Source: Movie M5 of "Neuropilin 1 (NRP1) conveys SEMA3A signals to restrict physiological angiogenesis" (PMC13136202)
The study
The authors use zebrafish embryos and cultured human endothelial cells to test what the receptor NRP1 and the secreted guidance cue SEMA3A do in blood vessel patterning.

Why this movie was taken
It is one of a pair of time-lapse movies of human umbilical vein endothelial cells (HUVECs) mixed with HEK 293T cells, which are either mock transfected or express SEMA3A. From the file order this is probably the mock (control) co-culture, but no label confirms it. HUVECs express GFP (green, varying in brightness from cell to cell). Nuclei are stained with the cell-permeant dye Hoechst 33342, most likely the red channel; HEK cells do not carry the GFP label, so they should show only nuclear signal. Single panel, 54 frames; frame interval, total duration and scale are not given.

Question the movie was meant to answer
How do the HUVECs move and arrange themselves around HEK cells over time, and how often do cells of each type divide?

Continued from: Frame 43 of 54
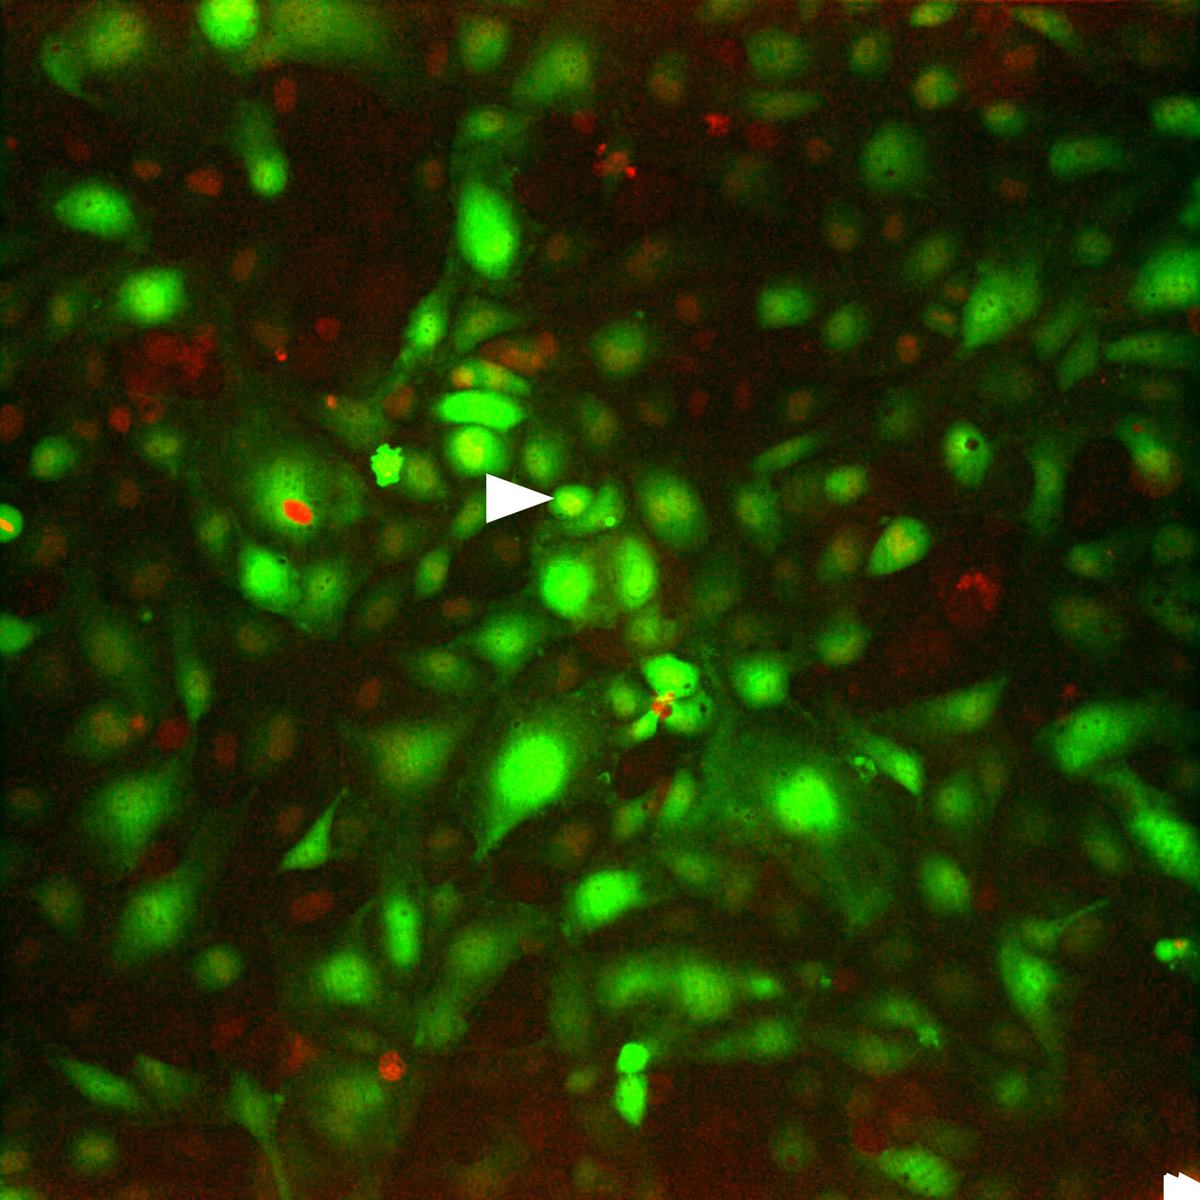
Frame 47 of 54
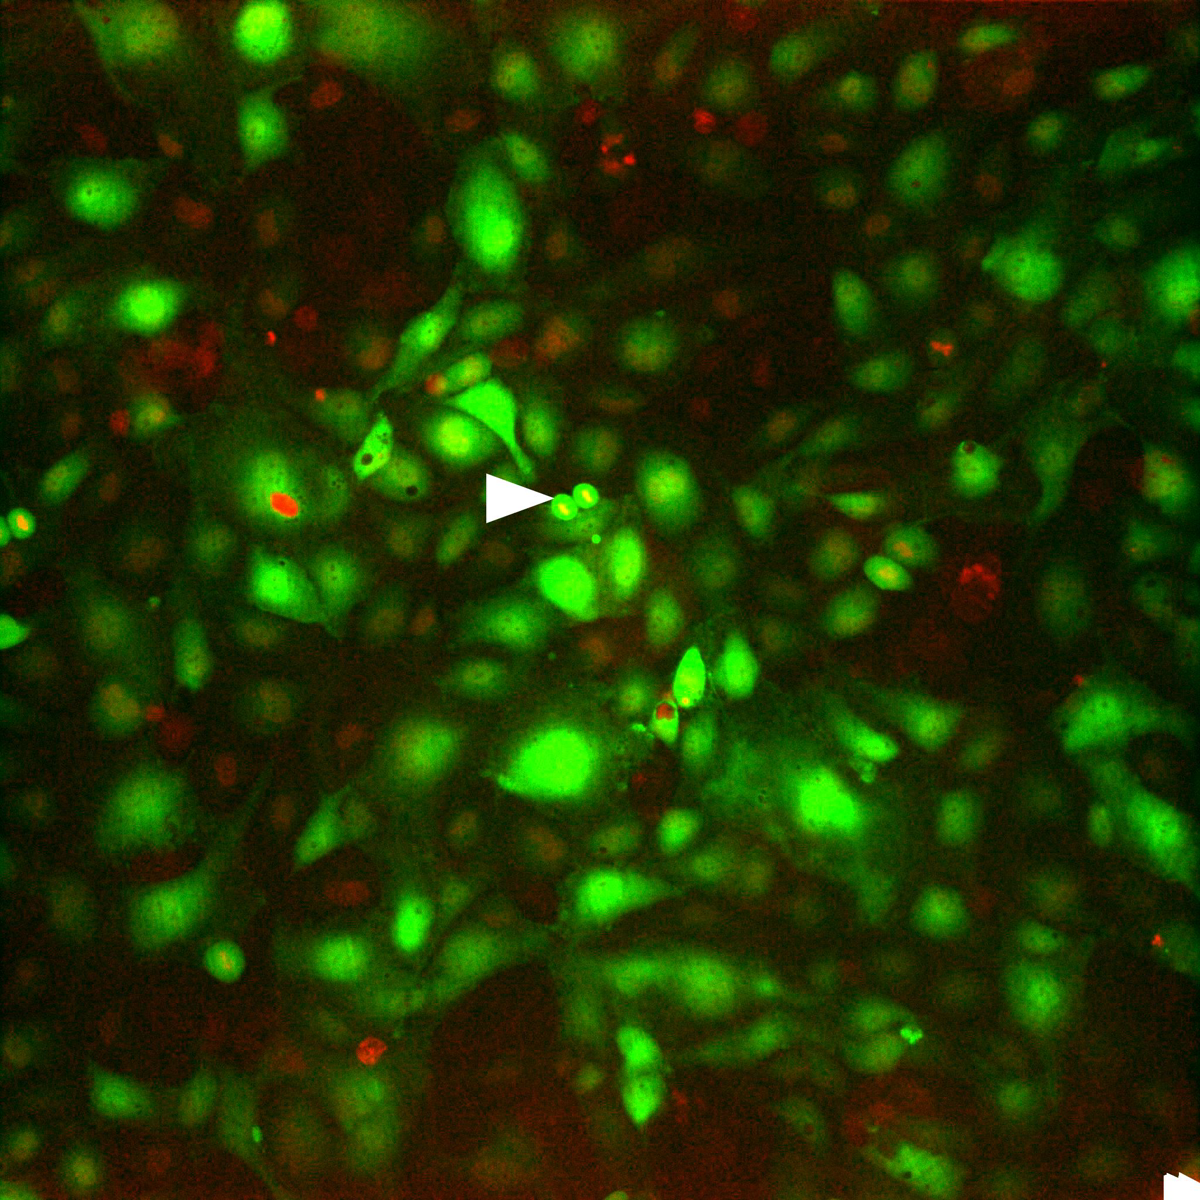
The HUVECs keep dividing quickly, and several suspect cells recover or resolve. The marked cell goes from clumped chromatin at frame 45 to a metaphase plate at 46 and two rounded daughters by 47. An unmarked HUVEC to its right, at the rim of the large patch, runs one frame ahead: its plate splits by 46, and by 47 its daughters are losing their sharp chromatin bars. So HUVECs divide even where the patch had been clear of them. The slow left-edge cell divides by 47, after about eleven frames with condensed chromatin, so its delay was not permanent arrest. A weakly GFP-positive cell at upper right forms a compact chromatin bar by 47, more likely a dim HUVEC than a HEK cell.

The small blebbing HUVEC smooths by 45, then spreads and elongates, so its contraction was reversible and not apoptosis.

The former crescent HUVEC grows a long process past its neighbour, repolarising after losing its tail. As the cells around the dying body separate, its largest piece ends up inside a GFP rim in the lower one, with a speck against the upper, making partial engulfment likely again.

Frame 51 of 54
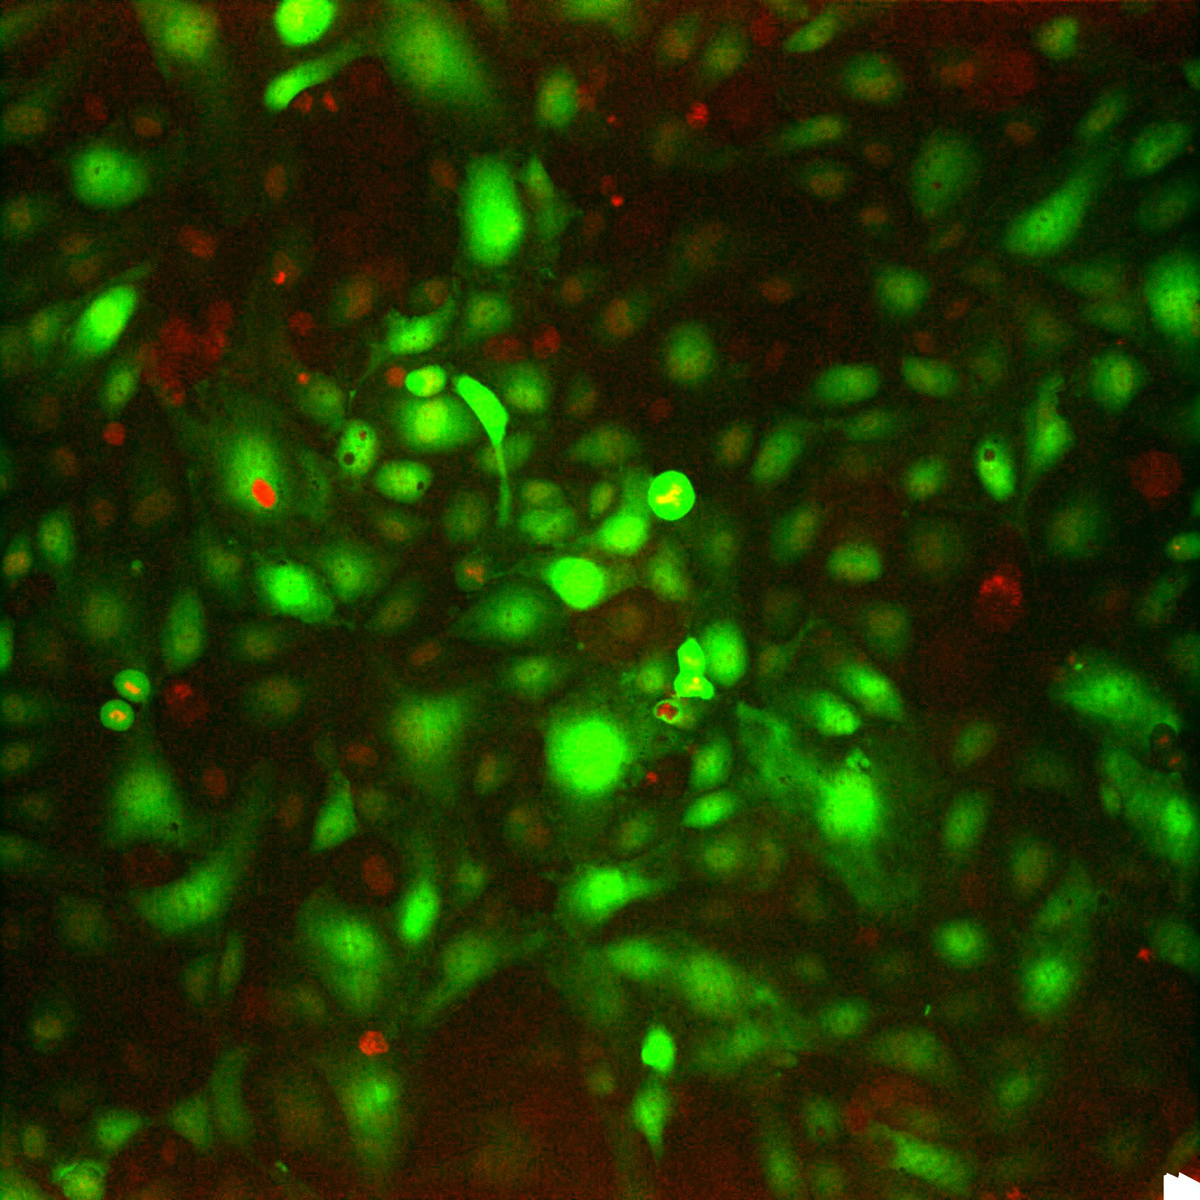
The co-culture keeps cycling, with both HUVECs and a probable HEK cell completing mitosis. The marked daughters flatten by frame 48, so readhesion follows cytokinesis almost at once. The HUVEC above the dying body rounds up with bent, irregular chromatin at 49 and 50, and becomes two irregular lobes with separate chromatin by 51, probably late cytokinesis with early respreading. HUVECs near the left edge and lower left also divide. To the right of the marked pair, a large HUVEC rounds up by frame 49; its chromatin is still bent, almost Y-shaped at 51, suggesting incomplete alignment or perhaps a multipolar spindle.

The weakly GFP-positive cell at upper right splits its plate by frame 49. A GFP-free nucleus beneath a bright HUVEC near the upper edge goes from a plate at 50 to two separate nuclei at 51, a likely HEK division. Cells move about twice as far between 50 and 51 as in other steps, so that step probably spans a longer time.

The dying body stays inside a GFP rim as the adjoining cell rounds up and divides, favouring engulfment by the lower HUVEC. The former crescent HUVEC narrows and trails a thinner process without much advance.

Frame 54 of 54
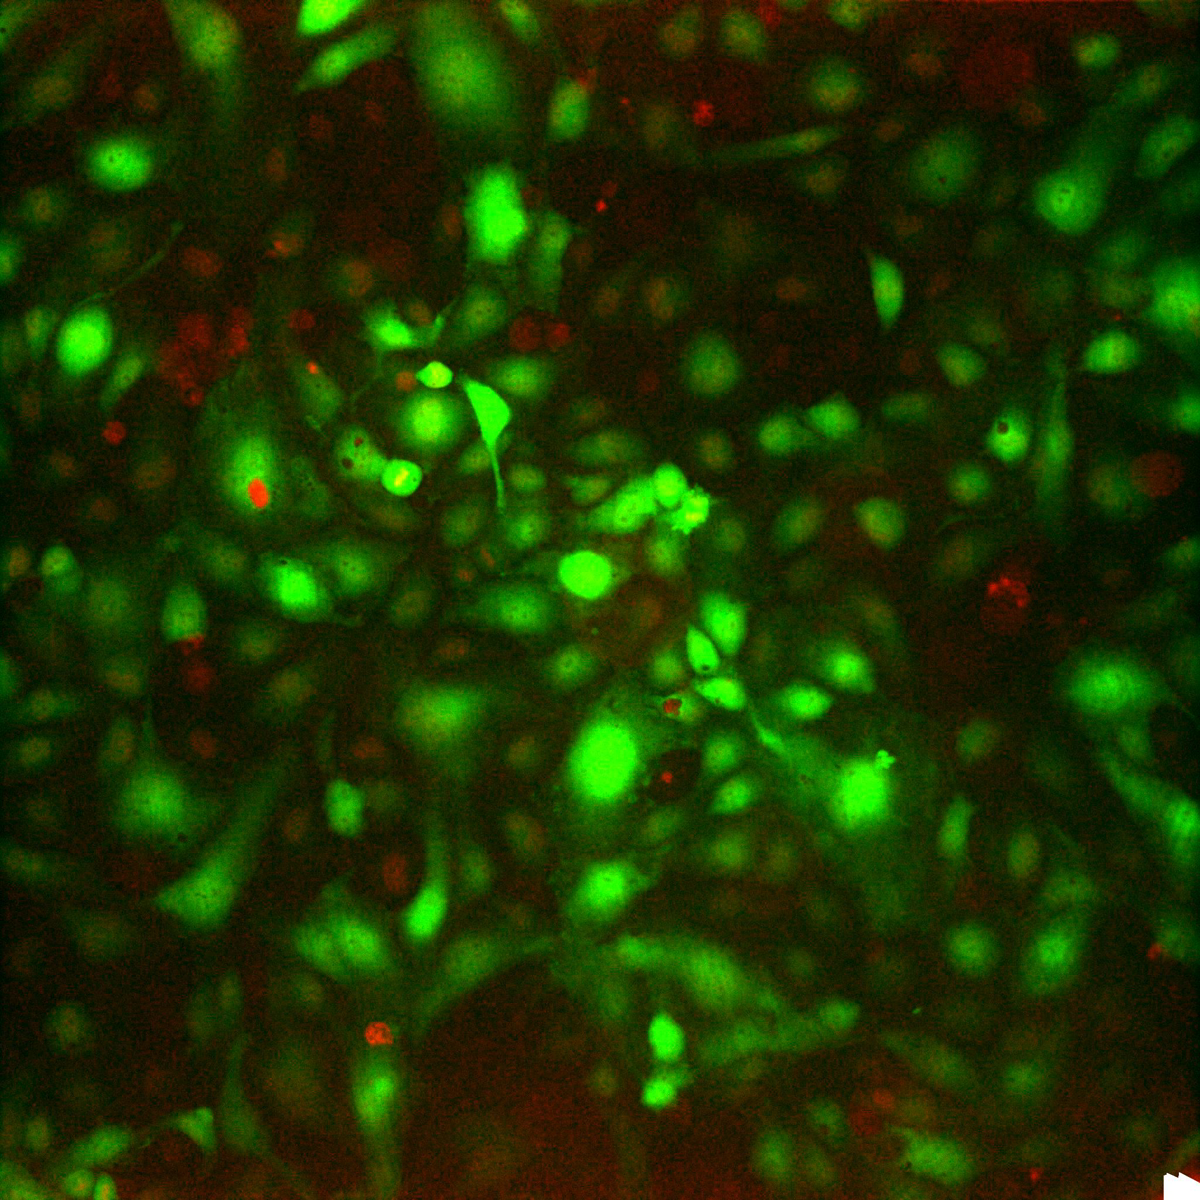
The HUVEC with Y-shaped chromatin divides abnormally. The Y persists at frame 52, and by 53 the chromatin lies in three masses within three lobes, which favours my multipolar-spindle reading over simple late alignment. By 54 one body is smooth while the other blebs violently around two condensed chromatin masses; two lobes may have merged or failed to part, and the daughters are probably aneuploid. Whether the blebbing body dies or recovers is unresolved.

Normal cycling continues. A weakly GFP-positive cell left of the disc carries a plate at 52 and is two bodies by 53. The two lobes above the dying body become separate, tapered daughters by 54, and the left-edge daughters have respread. A HUVEC beside the vacuole-bearing cell, still oval at 53, is round with a metaphase plate at 54. The dying body stays rimmed by GFP, still favouring engulfment. The very broad HUVEC draws one flank into a narrow strand, as in contractile retraction.

The movie ends with GFP-positive cells over roughly three quarters of the ground that was clear around the large patch at frame 12. The early clearing did not last, which fits a mock co-culture but cannot confirm it without the paired SEMA3A movie.

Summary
HUVECs crawl by extending protrusions and releasing their rear adhesions; for division they round up, segregate their chromosomes and respread. Here they do both beside probable HEK clusters. At frame 1 they are spread without common alignment. By frame 3 the HUVEC curved around the large patch has torn from its tail, and it moves on along the rim. HUVECs clear from this patch until about frame 12, then move back over the cleared ground. Clear HUVEC divisions begin at frame 7 and recur to the end, several close together at frames 31–38. Rounding to separation often takes only a few frames, though one cell keeps condensed chromatin for about eleven (frames 36–47). Probable HEK cells divide at frames 36, 37 and 51. Several HUVECs contract or bleb and then respread, while other Hoechst-rich bodies fragment as dying cells do. One HUVEC divides abnormally at frames 52–54. Neighbours keep rearranging, without forming aligned cords or a shared direction of travel.

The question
The movie answers this partly. HUVECs move individually and send cells and processes over the central disc (frames 11–20). The GFP-free ground around the large patch more than doubles by frame 12, but HUVECs enter it from about frame 26 and GFP covers roughly three quarters of it by frame 54, so no lasting repulsion is visible. Both cell types apparently divide: I count at least twenty GFP-positive divisions (for example frames 7, 13, 31 and 47) and three GFP-free ones. Weakly GFP-positive divisions at frames 25, 31, 49 and 53 are more likely dim HUVECs, although the authors' open arrowhead on the first may mean they classed it as HEK. These are minimum counts, and rates cannot be calculated without the frame interval and cell totals; the step from frame 50 to 51 probably spans a longer time than the others. Piled HEK divisions may be missed. GFP-positive cells here typically move about 1.5 times as far per frame as in the companion movie (file 7), but neither movie is labelled and density may differ, so this does not yet show a SEMA3A effect.

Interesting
First, a HUVEC carries Y-shaped chromatin from about frame 51 and forms three lobes at 53. This suggests a multipolar spindle and aneuploid daughters, with moderate confidence. Centrosome and tubulin labelling could test it; with the slow mitosis at the left edge, comparing lower light or Hoechst doses would check for phototoxicity.

Second, an intense Hoechst body travels with one HUVEC from frame 1 to 54 without dividing, while its host spreads very broadly. It may be an engulfed dying cell that is digested slowly. I am fairly sure they are associated, but less sure of uptake; an abnormal host nucleus remains possible. Confocal sections with membrane and lysosome markers would distinguish these.

Third, HUVECs first clear from the large patch and later cover much of the same ground, and one divides at its rim (frame 46). A fixed barrier or steady repellent would not predict this; changing patch height, adhesion or crowding as HUVECs multiply might. Confidence is low, because the patches' identity is inferred and cells above or below focus cannot be separated. Labelled HEK cells, three-dimensional imaging and inert obstacles of matching height would test this.

